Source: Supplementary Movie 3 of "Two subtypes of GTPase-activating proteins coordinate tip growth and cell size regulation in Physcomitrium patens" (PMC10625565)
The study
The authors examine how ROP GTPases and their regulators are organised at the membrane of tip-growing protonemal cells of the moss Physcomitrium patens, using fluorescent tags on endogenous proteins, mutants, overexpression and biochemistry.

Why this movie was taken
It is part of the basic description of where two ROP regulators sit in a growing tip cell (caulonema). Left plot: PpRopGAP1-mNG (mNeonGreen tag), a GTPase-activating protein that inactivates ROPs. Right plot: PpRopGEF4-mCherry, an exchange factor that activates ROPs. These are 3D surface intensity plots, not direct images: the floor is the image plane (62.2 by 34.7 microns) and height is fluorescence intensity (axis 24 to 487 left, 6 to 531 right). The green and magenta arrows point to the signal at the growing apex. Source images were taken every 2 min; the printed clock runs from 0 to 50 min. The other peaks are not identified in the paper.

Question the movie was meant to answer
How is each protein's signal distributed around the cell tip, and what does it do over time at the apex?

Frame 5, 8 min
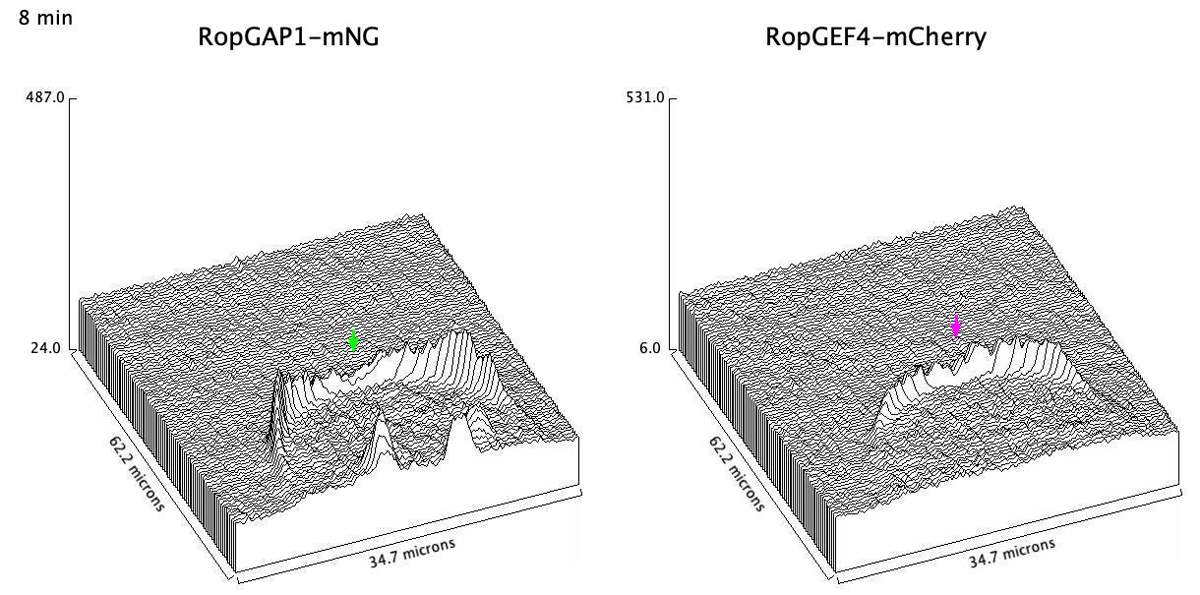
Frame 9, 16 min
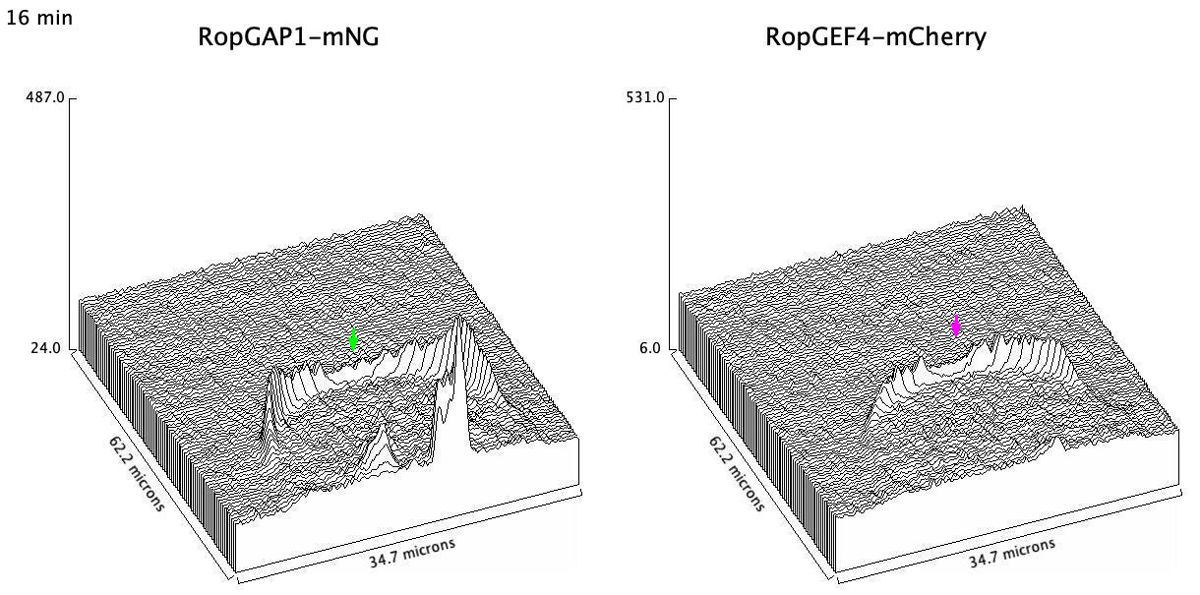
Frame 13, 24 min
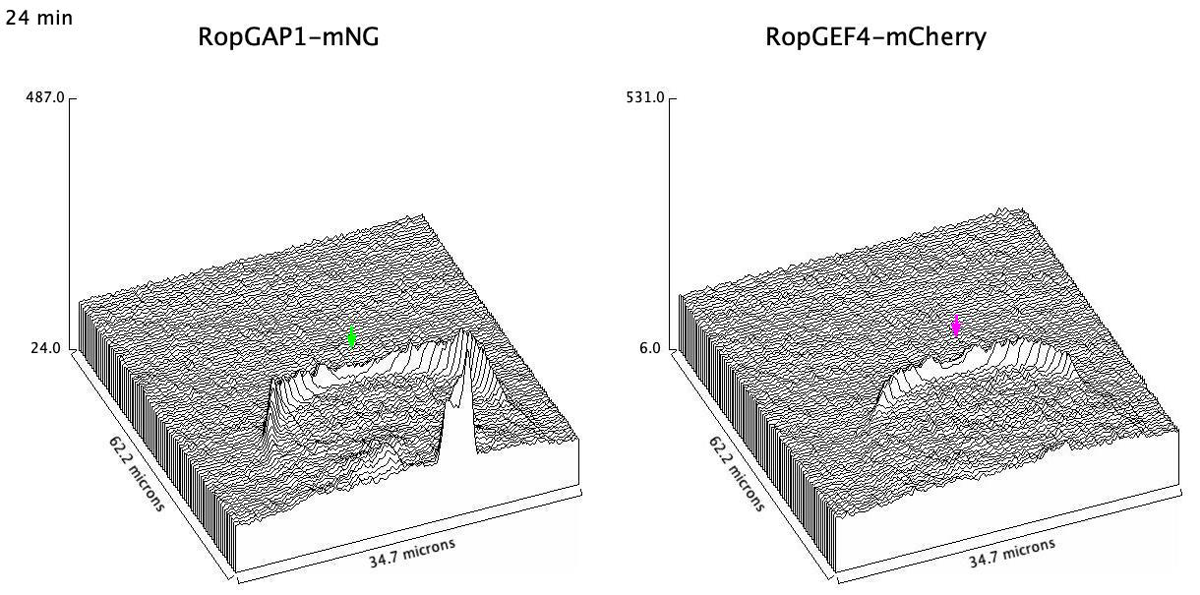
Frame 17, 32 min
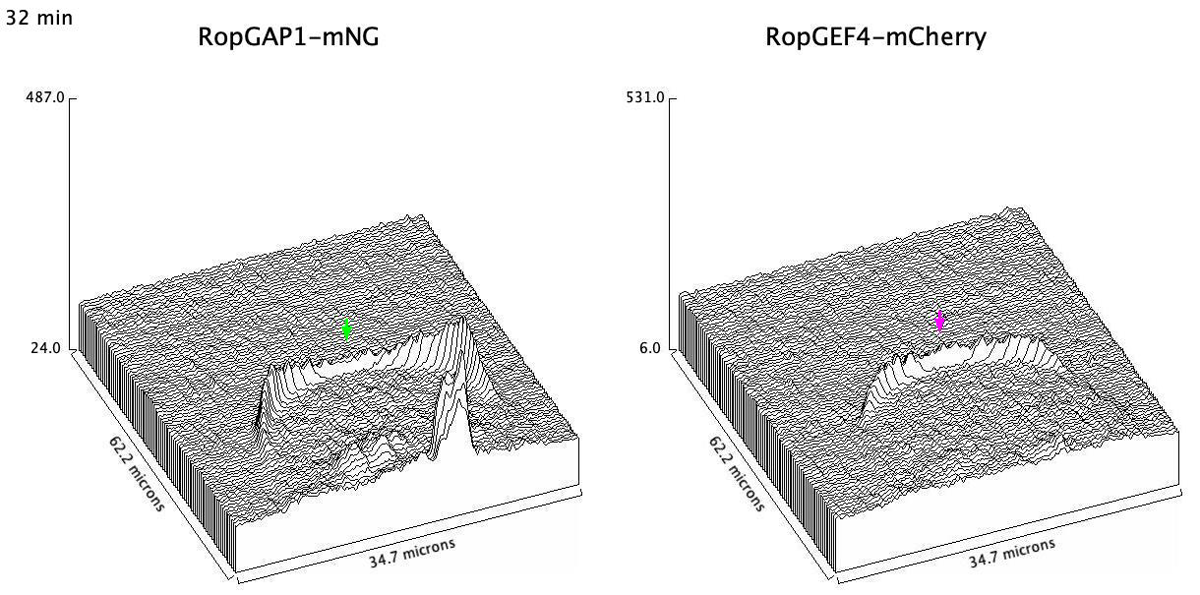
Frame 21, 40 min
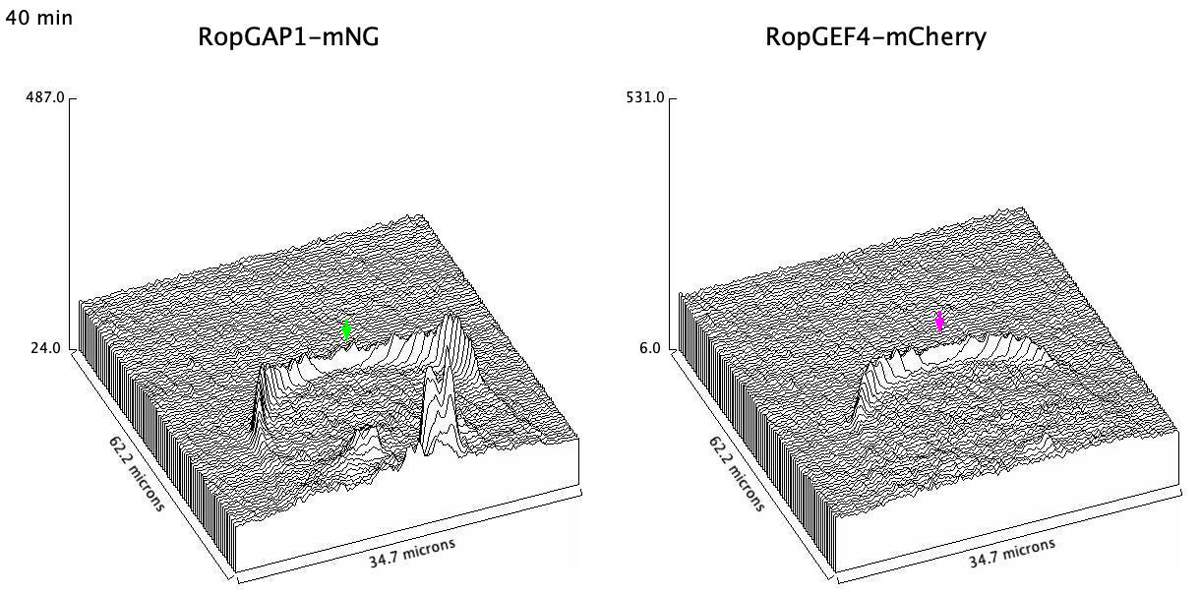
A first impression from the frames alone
RopGEF4 swings slowly from one flank of the dome to the other while the cell grows straight. Seen: the RopGEF4 cap is centred at 0 min and leans toward the flank beside the tall rear peak at 8-24 min (nearly 1.5-fold stronger at 16 min). It evens out at 30-32 min and favours the opposite flank from 36 min, about twofold by 48 min. The dome shows no matching turn. Established: ROP activation patches are thought to set growth direction in tip-growing cells. Inference: the activator patch may wander or slowly oscillate across the dome, and the cell may average its position over tens of minutes, or active ROP may stay centred while one GEF moves. RopGAP1's shoulders stay about equal, which argues against a simple focal tilt, though chromatic or z effects on the narrower cap remain possible.

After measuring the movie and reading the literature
Growth-activator cap swings sideways; its inhibitor follows
In the one growing moss tip cell that could be tested, the patch of the activator RopGEF4 slides from one side of the dome to the other and back over roughly an hour, and the edges of the inactivator RopGAP1's domain follow about six minutes later.

A tip cell needs a patch of active ROP at its apex to tell it where to grow. The first reader saw the activator RopGEF4 lean to one flank, then the other, in a surface plot. Movie 3 turns out to render the first 50 min of Supplementary Movie 2, which shows the same cell directly for 180 min (plot against image r=0.90). I measured there.

The limits come first. This is one cell (1 of 1 testable tips) in one optical plane, with no active-ROP sensor and no neutral membrane marker. The only other RopGEF4-tagged growing surface, a branch bulge in Movie 6, shows no swing.

In this cell the swing is real. The cap midpoint goes from +1.9 um at 16 min to -3.1 um at 48 min, against about 0.3 um noise. Both edges move together (r=0.80). The cap then returns, with turning points at 18, 52, 80 and 112 min before fading. It is visible by eye. Two to three cycles do not settle whether this is an oscillator or damped wandering.

One inference of the first reader fails. RopGAP1, the inactivator, does not stay put: its shoulder heights stay similar, but its domain edges follow RopGEF4, best at 6 min (r=0.97; 0.83 at zero lag), on both flanks, at all thresholds, in every part of the movie and in velocities. A tilted focal plane, dome rotation or bleed-through would shift both colours together; measured dome tilt is under 0.2 um. GAP also changes width, so it is not a pure translation.

Does the cap steer growth? Growth angle sways by about 3 degrees and correlates with cap position 10-12 min earlier, r=0.40-0.79, but one of six estimators is not significant, GAP1 position does not predict it, and in Movie 1 turning precedes the actin shift. I leave steering as suggested only.

The source paper reports GAP1 arriving about 8 min after RopGEF4, in ectopic transient patches (Fig. 2), and models GAP recruitment after GEF (Fig. 10). For the growing tip it mentions only oscillation at the apical low-intensity zone. Figs 1, 6 and Supplementary Fig. 1 show no position over time.

Nearest in print is the pollen-tube REN4 study, where the ROP1 cap shifts during reorientation and wanders in a model (PMC6030205). What is left as new is a measured, spontaneous, roughly hour-scale sideways swing with its GAP trailing, in one moss cell. Z-stacks of many tips, wild type and ropgap/ren, would decide how general it is and why.

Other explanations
1. Focal tilt, z drift, uneven light. For: single plane; dimming at 52 min. Against: these act on both colours at once, while GAP lags; swing predates and outlasts the dimming. About 6%.
2. Plot artefact of Movie 3. Refuted: same swing in direct images.
3. Dome rotating in the plane. Against: detrended wall midpoint moves only 0.10-0.19 um SD against 1.3 um for the cap, and both colours would shift together. Some weak correlation exists (up to 0.49 at 14 um). About 4%.
4. Cap circling the dome in 3D, seen as side-to-side in one plane. Not excluded; about 25%. It is still real movement.
5. Damped random wandering rather than oscillation. For: fades after 120 min, 2-3 cycles. Against: autocorrelation beats AR(1) series, post hoc. About 70%.
6. Active ROP stays centred while the GEF moves. Untested; GAP edges following argue against it. About 15%.
7. Bleed-through or chromatic offset. Predicts zero lag or a constant shift. About 2%.

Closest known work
Nearest: PMC6030205 (REN4, Arabidopsis pollen tube; passages opened). Same: the ROP cap shifts asymmetrically during reorientation, the REN4-free region predicts the new direction, and in its model noise shifts the cap, more so without REN4. Differs: pollen, minutes, spontaneous wandering simulated. Left as new: a measured, spontaneous, roughly hour-scale sideways swing of a RopGEF domain in a nearly straight moss tip, with GAP edges lagging (n=1 cell).
PMC10625565 (source; opened): same cell's raw movie; GAP after GEF4, but in ectopic domains; GAP1 shift on turning.
PMC6473103 (moss ROP-GEF4 knock-in; keyword passages opened): apical localisation; no lateral dynamics in those passages.
PMC4107278 (tobacco pollen tube transverse oscillations; passages opened): sideways tip oscillation at much shorter periods, no ROP imaging.
PMC7464287 (fission yeast Cdc42 model; not opened, search abstract only): GEF/GAP feedback and oscillation.

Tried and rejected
Against or inconclusive, all reported: (a) Movie 6 bulge: no swing. First measurement gave GEF/GAP midpoint r=0.71 at zero lag with no delay, on chloroplast-contaminated edges; re-measured along the membrane, edges are steady apart from chloroplast jumps, and the lag curve (r rising to 0.52 at 14 min, the last lag tried) is not interpretable. (b) Movie 1: actin-focus side correlates best when the turn comes first (r=0.77 with turning 24 min earlier, 0.01 at +12 min), so it does not support an apical marker leading growth; crude segmentation, one large turn. (c) GAP1 against growth angle p=0.14; circle-centre growth estimate p=0.015 and 0.11; differential flank advance r=0.48 at 9 min, no significance test. (d) GAP right/left intensity ratio only weakly follows GEF4 (r=0.35-0.44). (e) First GAP edge finders clipped the domain or failed in two frames and gave weak lags, right edge r=0.15 or less; fixed in a check and confirmed with a separate edge rule in a check. (f) In 0-50 min alone the velocity lag peak is broad (r 0.84 at zero, 0.98 at 4 min). (g) First stage-drift check failed because of chloroplasts and a code error; left-wall version SD 0.14 um, itself noisy.

